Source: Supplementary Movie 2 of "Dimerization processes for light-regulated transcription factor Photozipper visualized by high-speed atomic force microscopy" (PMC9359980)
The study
The authors use high-speed atomic force microscopy (HS-AFM) to image single molecules of purified Photozipper (PZ) in buffer, in the dark and under blue light. PZ is an N-terminally truncated, modified aureochrome-1 from the alga Vaucheria frigida, made in E. coli. It has a blue-light-sensing LOV domain and a DNA-binding bZIP domain, joined by a linker.

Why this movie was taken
It is the light-condition recording in a basic comparison of PZ in the dark, PZ in light and a mutant PZ. It shows wild-type PZ (no DNA, no cells) on a mica surface under continuous blue light (450 nm); the matching figure panel gives 50 nM protein. There is no fluorescent label: colour is height, black for the low mica surface and orange to white for higher points (about 3.5 nm full scale in the figure panel). Single panel, 100 × 100 nm, 200 × 200 pixels (0.5 nm per pixel), 0.5 s per frame, 27 frames, played at twice real speed. No clock or scale bar is printed.

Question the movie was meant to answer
What sizes and shapes do PZ molecules have under blue light, and how, if at all, do they move or change over time?

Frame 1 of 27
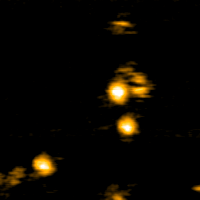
Photozipper is a light-switched DNA-binding protein reduced here to its purified molecules: a flavin-holding LOV domain joined by a linker to a bZIP segment, whose basic region grips DNA and whose leucine zipper pairs two subunits. Other work shows that PZ is mainly monomeric in the dark, with the LOV domain restraining bZIP. Blue light bonds the flavin to a LOV cysteine, bZIP is released, and dimerization and DNA affinity rise. With continuous blue light and no DNA, the movie asks what shapes lit PZ takes and whether they change.

Already in this frame PZ is a mixed population. Three molecules or assemblies sit as compact, tall globules about 10 nm across, a width the tip exaggerates, and they hold still long enough to be traced as smooth, rounded bodies. Lower, streaky material lies beside the upper globule and near the lower-left one, and a similar patch near the top has no tall core. Streaks that break between scan lines mean these parts move within milliseconds, as weakly held protein would. They could be flexible bZIP and linker segments, or separate, loosely adsorbed molecules. The globules are probably folded LOV-containing cores, but one frame cannot tell monomer from dimer.

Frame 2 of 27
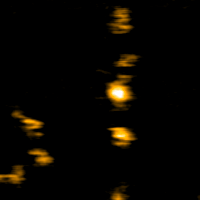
Lit PZ is far from static: within half a second, two of the three compact globules lose their tall, rounded form, while the upper one keeps its height and place. That fixed neighbour argues against stage drift. The middle globule shifts about 5 nm and becomes lower and ragged, as if its hold on the mica had loosened. At the lower-left site the tall globule is gone, leaving a low, mobile patch, and a second appears about 20 nm away. A dimer or larger assembly may have come apart, but one molecule leaving or rearranging while another landed would look the same.

The streaky material beside the upper globule has also gone, and a similar patch lies beyond it, separated by bare mica. This favours a separate, loosely adsorbed molecule over a flexible bZIP arm, though a thin linker could escape detection. My earlier reading of all the globules as stable folded cores now looks too simple.

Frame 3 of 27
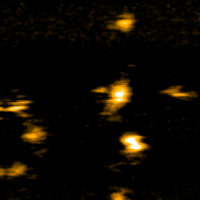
The lit PZ molecules keep rearranging, and at least one change reverses. The middle body, low and ragged half a second ago, is tall again after moving about 7 nm, which leaves it about 3 nm further from the upper globule. It now carries two peaks about 4 nm apart. Those could be the two LOV domains of a dimer: the study's close-up recording of a lit dimer shows paired LOV peaks about 2–3 nm apart. A single mobile globule hopping sideways between scan lines would draw a similar zigzag, so this is not yet evidence of dimerization. Its recovery means the earlier lowering need not have been loss of protein.

The upper globule holds its place but has a smaller tall core, and low material now trails continuously about 13 nm from its peak. That revives the flexible bZIP-linker reading I had played down, although a loosely held neighbour touching it remains possible. The patch beyond it has gone and another has appeared about 30 nm to one side, while the topmost patch has become more compact. Weakly adsorbed molecules are probably diffusing or exchanging with solution, too fast to track individually.

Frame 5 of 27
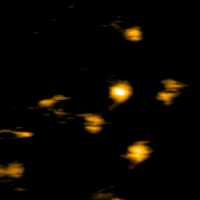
Most lit PZ molecules are still shifting and reshaping over this second, but the upper globule settles. Its broad trailing material gives way to a tall, rounded body with a thin tail ending about 8–10 nm from the peak. The topmost molecule, after shifting about 7 nm and briefly standing taller, also ends compact, with a faint strand leading away. A compact core with a flexible tail fits a LOV domain with part of its linker or bZIP exposed. In a related diatom aureochrome the bZIP–LOV linker is highly dynamic and probably unstructured (PMC4721966). Height alone cannot identify the domains, and a loosely held neighbour could mimic the strand.

The middle body's two peaks merge, then part again by only 2–3 nm, lower and banded along the scan lines. This does not count against a dimer, because the study's close-up of a lit dimer shows the same thing: two LOV peaks 2–3 nm apart in some frames and one peak in others. Hopping or tilting of a single core remains equally possible. A new low, two-part body lies about 20 nm from the upper globule. It may be the patch that briefly sat beside that globule, or a fresh arrival from solution, so neither assembly nor dissociation is established.

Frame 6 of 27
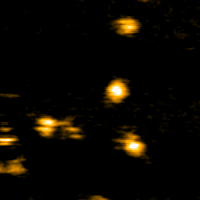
Lit PZ molecules keep exchanging places on the mica while the better-anchored ones hold on. Two loosely held bodies flanking the upper globule are no longer where they were. On the left, a taller, banded body now lies near a lower, broken one about 13 nm away, with faint material bridging them. Two weakly adsorbed molecules may have drifted 10–12 nm into contact, but loss to solution and fresh landing would look the same. Contact alone does not show zipper-mediated dimerization, and the banding means both moved during the scan.

The middle body has regained height with one dominant peak and low, ragged material on one side. A single peak leaves its state open, since lit dimers in the study's close-up recording also lose and regain their second peak from frame to frame. The upper globule stays tall, but its thin tail is now only a faint, blunt fringe, and the topmost molecule's strand is gone. These extensions are therefore short-lived: perhaps flexible linker or bZIP that moves too fast to trace or folds against the core, or neighbours that left.

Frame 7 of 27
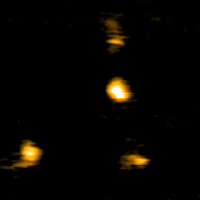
The lit PZ bodies that seemed to touch are replaced by one larger globule. The banded body and its lower neighbour have left bare mica, and the mobile body at the edge of view is gone too. One compact globule, about 10 nm across, now sits some 17 nm from the taller partner's old place and 11 nm from the earlier low patch. Its peak is no taller than before, but two LOV domains lying side by side need not stand higher than one. Its bulk, height summed over its footprint, is about 85% of the touching pair's total and somewhat more than the larger partner's alone, as a dimer would give. It also matches the well-anchored upper globule. Still, the larger partner could simply have moved and gripped the mica better while the other left, or a new molecule could have landed. Low material trails about 15 nm from it, either flexible bZIP-linker or a loose neighbour.

The upper globule holds its place, but its tall core lengthens to one side and ends abruptly, probably because the protein tilted or hopped mid-scan. The middle body shifts about 7 nm and lowers again. The topmost one becomes a low, broken trail about 18 nm long, more likely a molecule sliding during imaging than one unfolding.

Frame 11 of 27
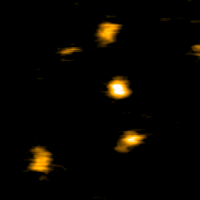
Over these two seconds, lit PZ alternates between settled and loosened states, and four bodies keep their neighbourhoods throughout. The middle body becomes tall and compact again within half a second, holds for about a second, then grows a lower lobe about 6 nm from its peak. The lower-left globule stays compact at first, then broadens and loses height, ending banded, about 13 nm long and 7–8 nm away. Reversible loss of height fits tilting or weakened adsorption better than unfolding, though domain rearrangement could contribute. The topmost molecule's trail turns compact, breaks up and recovers, supporting local jitter.

Short extensions come and go on opposite sides of the upper globule, as a flexible bZIP-linker might, while its core stays put and ends with two close peaks that do not establish a dimer. Low material reappears beside the lower-left globule too, but a neighbour beyond view could supply it. Elsewhere, brief visitors appear at shifting sites, consistent with one molecule hopping 18–19 nm per frame or with exchange from solution.

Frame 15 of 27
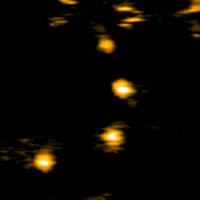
Lit PZ molecules near the top meet and separate within about a second, while the better-held bodies reshape in place. The topmost molecule briefly becomes a tall, multi-lobed assembly, with two peaks about 7 nm apart, just as the neighbour to its left disappears. Half a second later only low streaks remain there and a globule lies about 20 nm away, so any association was transient. A compact body with a low, 10 nm extension now occupies the area. My "local jitter" reading of the topmost molecule now looks too narrow, since sliding or exchange must also be considered.

The lower-left body splits into two stacked lobes about 6 nm apart, then ends as one taller globule with a broken fringe. Two dimer subunits could rearrange this way, but so could one molecule hopping mid-scan. The middle body also breaks up, re-forms and regains height after moving about 10 nm. The upper globule keeps its core while its low extension switches sides, still consistent with flexible bZIP-linker.

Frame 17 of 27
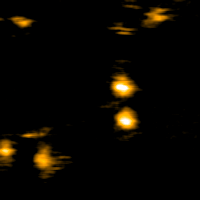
Two well-held PZ bodies come close without joining. The middle body moves about 11 nm toward the upper globule in half a second and looks low and ragged on arrival. It then shifts only about 2 nm more and becomes tall again, as if it had loosened, slid and found a firmer hold on the mica. The two tall peaks end about 17 nm apart with only faint, broken material between them, so proximity has not produced a stable dimer from these two bodies, although each could already be one.

The lower-left body loses height almost in place and grows ragged fringes, which fits tilting or domain rearrangement better than sliding. A separate globule now stands about 19 nm away at the edge of view, where low patches lay before. This strengthens the idea that some of the earlier fringe there came from a mobile neighbour rather than flexible bZIP-linker. The loosely held molecules near the top keep sliding or exchanging, so their identities are lost.

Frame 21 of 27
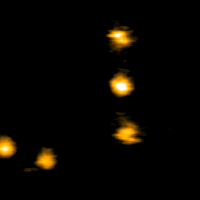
Two loosely held PZ molecules near the top give way to one larger body, a possible dimerization. The neighbour beyond the upper globule settles from streaks into a compact body, then turns into broken, low material reaching the globule's edge, while another mobile molecule flickers about 35 nm away. Half a second later both are gone, and a taller body with two peaks about 3 nm apart stands roughly 25 nm from the globule, which is nearly bare again. That spacing resembles the paired LOV domains in the study's close-up of a lit dimer, and its bulk is about 80% of the two vanished molecules combined. The farther molecule alone could account for most of that bulk, so one long hop plus loss of the visitor is also possible. The passing visitor weakens my flexible bZIP-linker reading of the globule's larger extensions.

The upper globule stays tall and in place throughout, perhaps a well-adsorbed dimer. The middle body loses height and regains it, shows two peaks, then retreats about 7 nm and turns low and banded, again fitting loosening and sliding. The lower-left body briefly stands tall, then lowers but stays compact, so its height recovers without lasting assembly.

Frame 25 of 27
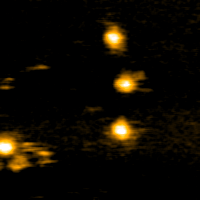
The enlarged topmost PZ body lasts, so its change is not just another flicker. It shows a second, lower lobe in two frames, then settles into a tall, compact globule as bulky as the upper one and more than twice its own usual bulk over the first 5 s. A dimer formed about two seconds ago would behave this way, but so would one molecule gripping the mica better, since the middle body's bulk swings as widely with no partner in view. The middle body also settles tall. Both now have one dominant peak, which cannot exclude dimers, because paired LOV domains often blur into one.

The lower-left molecule approaches the globule at the edge of view, is briefly linked to it, then loses its hold on the mica. Over the first second it closes from about 21 to 17 nm, and a low, thin bridge joins them for two frames. The bridge could be touching bZIP-linker segments or loose protein moving between the cores. By the end, the edge globule stands tall while its partner is only streaks and a low patch about 11 nm from it: probably one molecule hopping mid-scan, though it may have come apart. The upper globule dips in height and recovers, then shows two low prongs reaching about 12 nm. No separate neighbour stands on that side, which partly revives the flexible bZIP-linker reading. Faint speckle in the last scan is probably noise, so only the stronger extensions count.

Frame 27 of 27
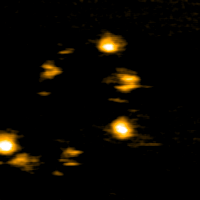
The best-anchored PZ body, the upper globule, now loosens too. Its two prongs vanish within half a second while the core stays tall; then the core drops and breaks into two bands about 4–5 nm apart, with low material on the opposite side. Tilting or hopping of one core could draw this, as could two subunits shifting. The middle body stays tall and in place, and the enlarged topmost one slides about 5 nm without losing height, so not every move requires a visibly lowered state. Across open mica to the left, another molecule arrives as a zigzag of streaks, then moves about 10 nm and contracts, as a weakly held one would.

Near the tall edge globule, the low patch persists about 10 nm away while separate streaks end about 25 nm from the patch. My single-hopping-molecule reading now looks less likely: at least two loose parts or molecules are probably present.

By the end, lit PZ has shown compact bodies with transient extensions, lateral motion, brief contacts and one enlarged body that lasted. In the study's dark recording the compact bodies are smaller, with a median footprint near 65 nm² against about 98 here. Light-driven dimerization would give that difference, although the two recordings may not share a height scale.

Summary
Photozipper (PZ) couples a blue-light sensor, LOV, to a DNA-binding and pairing segment, bZIP. In other work, PZ is monomeric in the dark and light drives non-covalent dimerization, raising its hydrodynamic radius from about 2.9 to 3.75 nm (PMC8184817). Here, under continuous blue light without DNA, PZ shows compact globules about 10 nm across alongside lower, mobile material. Between 0 and 1 s, the middle body shifts, lowers and becomes tall again. The upper globule creeps only about 7 nm in 13 s while short extensions appear and vanish around it. Two loose bodies nearly touch at 2.5 s and are replaced by one larger globule at 3 s; others meet and separate near the top by 7 s. By 8 s, the middle body has approached the upper globule and regained height without joining it. At 10 s, two mobile bodies near the top give way to one larger body that is still present at 13 s. A low bridge briefly links two lower-left bodies around 11 s, then one loses its compact form. By 13 s, even the upper globule is low and banded. Weak, changing adsorption to mica probably drives much of this motion, with domain flexibility and some pairing contributing.

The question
The movie answers this largely for shape and motion, and partly for assembly. Lit PZ appears as compact, roughly round bodies about 10 nm wide, broadened by the tip, and as lower, elongated or fragmented forms. The tallest peaks reach the top of the height range, about 3.5 nm if the figure's scale applies. Frames 1, 5, 11 and 17 show this range. Frames 1–3, 15–17 and 25–27 show shifts of several nanometres, changes in height and brief contacts. Two close peaks can come from a molecule moving mid-scan, but the study's close-up of a lit dimer also shows LOV peaks 2–3 nm apart that come and go, so single-peaked frames do not exclude dimers. Compact bodies here have a median footprint of about 98 nm², against about 65 in the dark recording and about 94 for the lit mutant PZ-S2C. That fits light-driven dimerization. The recordings may differ in height scale and tip, and the dark one is scanned at half the speed, so monomer and dimer fractions still need calibrated volumes.

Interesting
1. The middle body alternates between low, ragged and tall, compact forms, often while moving (frames 1–3, 15–17). PZ may loosen and re-anchor, or its domains may rearrange. The reversibility is clear; the cause is not. Mutant PZ-S2C bodies also change height while staying nearly in place, so a height dip need not mean dissociation. Varying tip force and surface chemistry, and cross-linking the domains, could separate these.

2. Short extensions change sides around the upper globule (frames 5, 11–15, 25). They may be flexible linker or bZIP; the linker is highly dynamic in a related diatom aureochrome (PMC4721966). Some larger ones were probably passing neighbours. My confidence is low to moderate. Linker or bZIP truncations, faster scanning and added target DNA would test this.

3. Contacts between bodies end differently. Those in frames 12 and 23–24 are transient, while two small bodies become one larger body in frames 6–7 and again in frames 20–21. The second lasts to the end, with more than twice the topmost body's bulk in the first 5 s. These may be dimerization events, and the study's other light recordings show both dimerization and dissociation. My confidence is moderate at best, because firmer adsorption also makes a molecule look bulkier and identities are lost between frames. Faster scanning through a contact, zipper mutants and a concentration series, compared in dark and light, would test it.

